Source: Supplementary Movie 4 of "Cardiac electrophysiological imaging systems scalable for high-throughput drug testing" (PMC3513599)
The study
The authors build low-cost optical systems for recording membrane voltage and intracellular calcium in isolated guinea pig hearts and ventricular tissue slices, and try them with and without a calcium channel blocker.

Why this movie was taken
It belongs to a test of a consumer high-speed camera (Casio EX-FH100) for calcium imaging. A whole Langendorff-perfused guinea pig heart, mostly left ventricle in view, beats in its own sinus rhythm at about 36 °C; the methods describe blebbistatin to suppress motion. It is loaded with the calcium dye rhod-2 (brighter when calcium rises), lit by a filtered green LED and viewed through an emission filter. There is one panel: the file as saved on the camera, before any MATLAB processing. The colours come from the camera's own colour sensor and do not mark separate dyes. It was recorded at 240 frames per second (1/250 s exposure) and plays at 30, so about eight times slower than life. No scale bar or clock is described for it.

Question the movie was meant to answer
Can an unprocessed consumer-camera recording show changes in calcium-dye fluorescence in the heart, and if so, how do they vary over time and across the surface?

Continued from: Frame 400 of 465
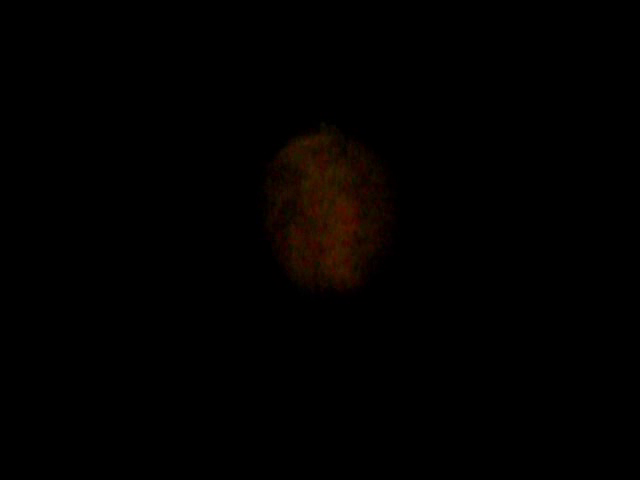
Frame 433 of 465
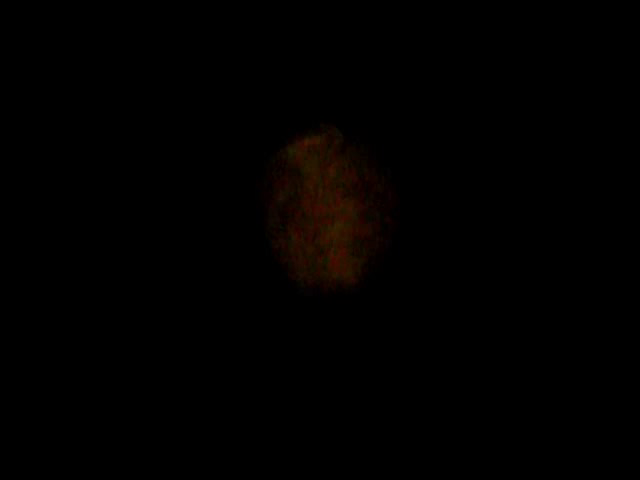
The ventricular myocytes have passed the rounded top of the fifth transient and cleared nearly half of it. Rhod-2 fluorescence tops out between about frames 403 and 410, sags from about frame 413, is down by about a fifth at frame 422 and by nearly half at frame 433, from base to apex. The sag starts about 75 ms after this upstroke, as in the four earlier beats, and the peak is within about 3% of theirs. Calcium entry, release and removal by SERCA and the sodium-calcium exchanger therefore keep the same balance over nearly two seconds, with no alternation of large and small or long and short transients.

The flanks fade into the dark while the central strip and base rim remain visible, a repeat that still does not show earlier recovery at the sides. The lobe beyond the cleft has returned close to its resting glow. Its rounded edge is faintly visible by frame 433, but well before the next atrial impulse is due, so I would not read it as atrial firing. At the current rhythm, the sixth ventricular upstroke would come after the recording ends.

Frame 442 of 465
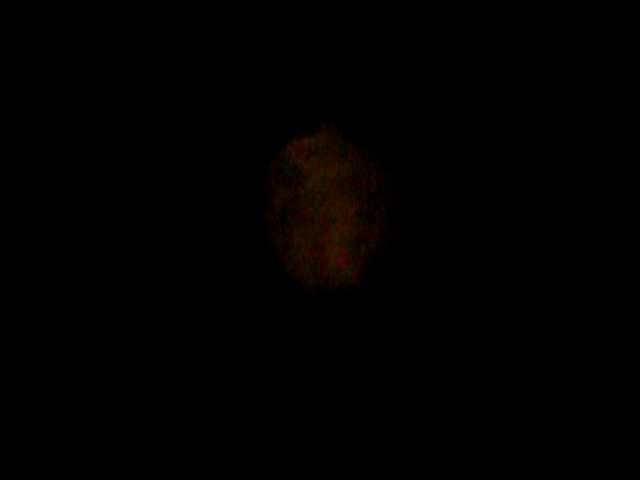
The ventricular myocytes are still clearing calcium from the fifth transient. Over these 37 ms rhod-2 fluorescence falls from over half to about a fifth of its rise, across the whole ventricle. About 190 to 200 ms after the upstroke, the earlier beats had reached a similar level. The repeat fits a steady removal rate. In guinea pig ventricular myocytes removal is shared by SERCA, the sodium-calcium exchanger and slower routes (PMC7187457), but this camera signal cannot separate their shares.

The apical strip dims along with its surroundings yet remains among the easier parts to see, as does the base rim, so this decay adds no evidence for regional differences in uptake. No recovery front is visible, and the faint edge at the base shows no rise that would suggest an early atrial impulse.

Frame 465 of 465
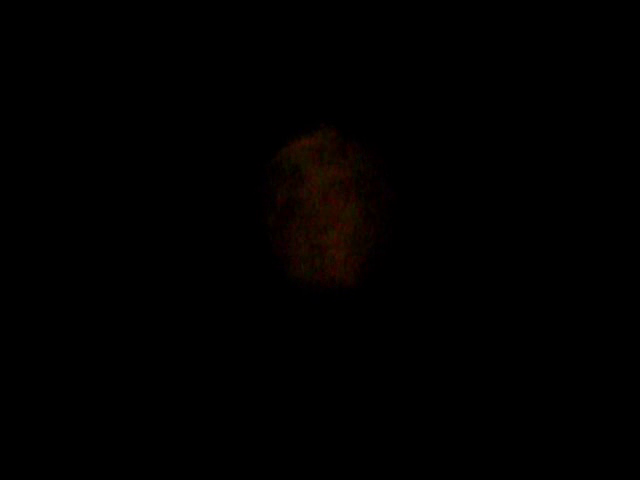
The ventricular myocytes have cleared the rest of the fifth calcium transient and are back near diastole. Over these 96 ms rhod-2 fluorescence loses its last fifth, gradually and with no step. By the end, about 290 ms after the upstroke, the ventricle is as dim as at this delay in earlier beats and as dim as before the first one. SERCA and the sodium-calcium exchanger therefore restore low calcium each time. The middle of the ventricle stays well above the camera's black level, so its flat diastole is not a cut-off, although the dye is not calibrated and the true calcium level is unknown. The lobe at the base shows no rise, as expected with the next atrial impulse still due after the recording ends.

The raw recording thus follows five transients about 389 ms apart, each with a rise of about 25 ms, a rounded top and a slower fall. Across the surface the lobe, probably an atrial appendage, leads the ventricle by about 45 ms on every beat. The ventricle then rises nearly together, but averaging the five beats shows mid-ventricle ahead of the part of the strip nearest the apex by about 4 ms. No consistent regional order of recovery emerges.

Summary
The sinus node paces this perfused guinea pig heart. In each ventricular myocyte, depolarisation is known to open L-type channels, whose calcium triggers ryanodine receptors to release more from the sarcoplasmic reticulum. SERCA and the sodium-calcium exchanger then clear it. Blebbistatin blocks contraction downstream, so calcium can cycle with little movement.

Over about 1.9 s, rhod-2 fluorescence rose and fell across the ventricle five times. The rises began at about 0.09, 0.48, 0.86, 1.26 and 1.64 s, 384 to 394 ms apart (about 154 beats per minute). Each took the ventricle to nearly twice its diastolic brightness, in roughly 25 ms. The signal peaked some 50 ms after onset, began to sag at about 75 ms, fell to half at about 160 ms and was within a tenth of diastole by about 235 ms. A lobe beside the base, probably an atrial appendage, brightened about 45 ms before the ventricle on every beat and faded while the ventricle was still high. Peak size varied by only about 3%, with no alternation, suggesting that release and removal stayed balanced. Voltage and individual calcium fluxes were not recorded.

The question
Yes, for the time course. The unprocessed recording shows clear fluorescence changes: the ventricle is dim at frame 1, bright around frames 35, 127, 221, 314 and 406, and dim again between and at frame 465. Five regular cycles from an unchanged baseline argue against bleaching or drift. The lobe and the ventricle brighten at different times, which excludes exposure changes. The tissue pattern shifts by well under 1% of the heart's length within a beat, so motion is not the cause. The fast rise and slower fall fit calcium transients.

Across the surface, the strongest difference is the lobe's lead. Within the ventricle the change is shared from base to apex and includes the flanks, which look weak because they are dim. By eye no wavefront is visible. Averaging the beats shows mid-ventricle rising first and the part of the strip nearest the apex, on the cleft side, about 4 ms later. The study's processed calcium movie in sinus rhythm, which appears to show the same heart, has the same order. No consistent recovery sequence emerges. The camera's unknown tone curve, and its black cut-off on the flanks, prevent calibrated amplitudes.

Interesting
The lobe leads each ventricular rise by 43 to 47 ms, and its transient lasts about 80 ms at half height against about 150 ms in the ventricle. Guinea pig atrial muscle is known to have shorter calcium transients and action potentials than ventricular muscle (PMC10650485). I am confident of the order and fairly confident of an atrial appendage, with the lead reflecting atrioventricular conduction. Atrial and ventricular electrodes, then slowing the node with adenosine, would test it.

The ventricular signal stays within a tenth of its peak for about 70 ms, then falls faster. Sustained L-type entry during the plateau, ending at repolarisation, could contribute, but rhod-2 buffering or pooling of many cells could too. I am confident of the shape, not its cause. Simultaneous voltage imaging, a lower-affinity dye and partial L-type block would help separate these.

The strip from mid-ventricle to apex keeps gaining late in every upstroke. It is both brighter at rest and a few milliseconds later than mid-ventricle on all five beats, so later activation probably contributes alongside fixed differences in loading, light or geometry. I am moderately confident, because the lag is about one frame. Faster imaging, with activation maps repeated while pacing from different sites, would test it.

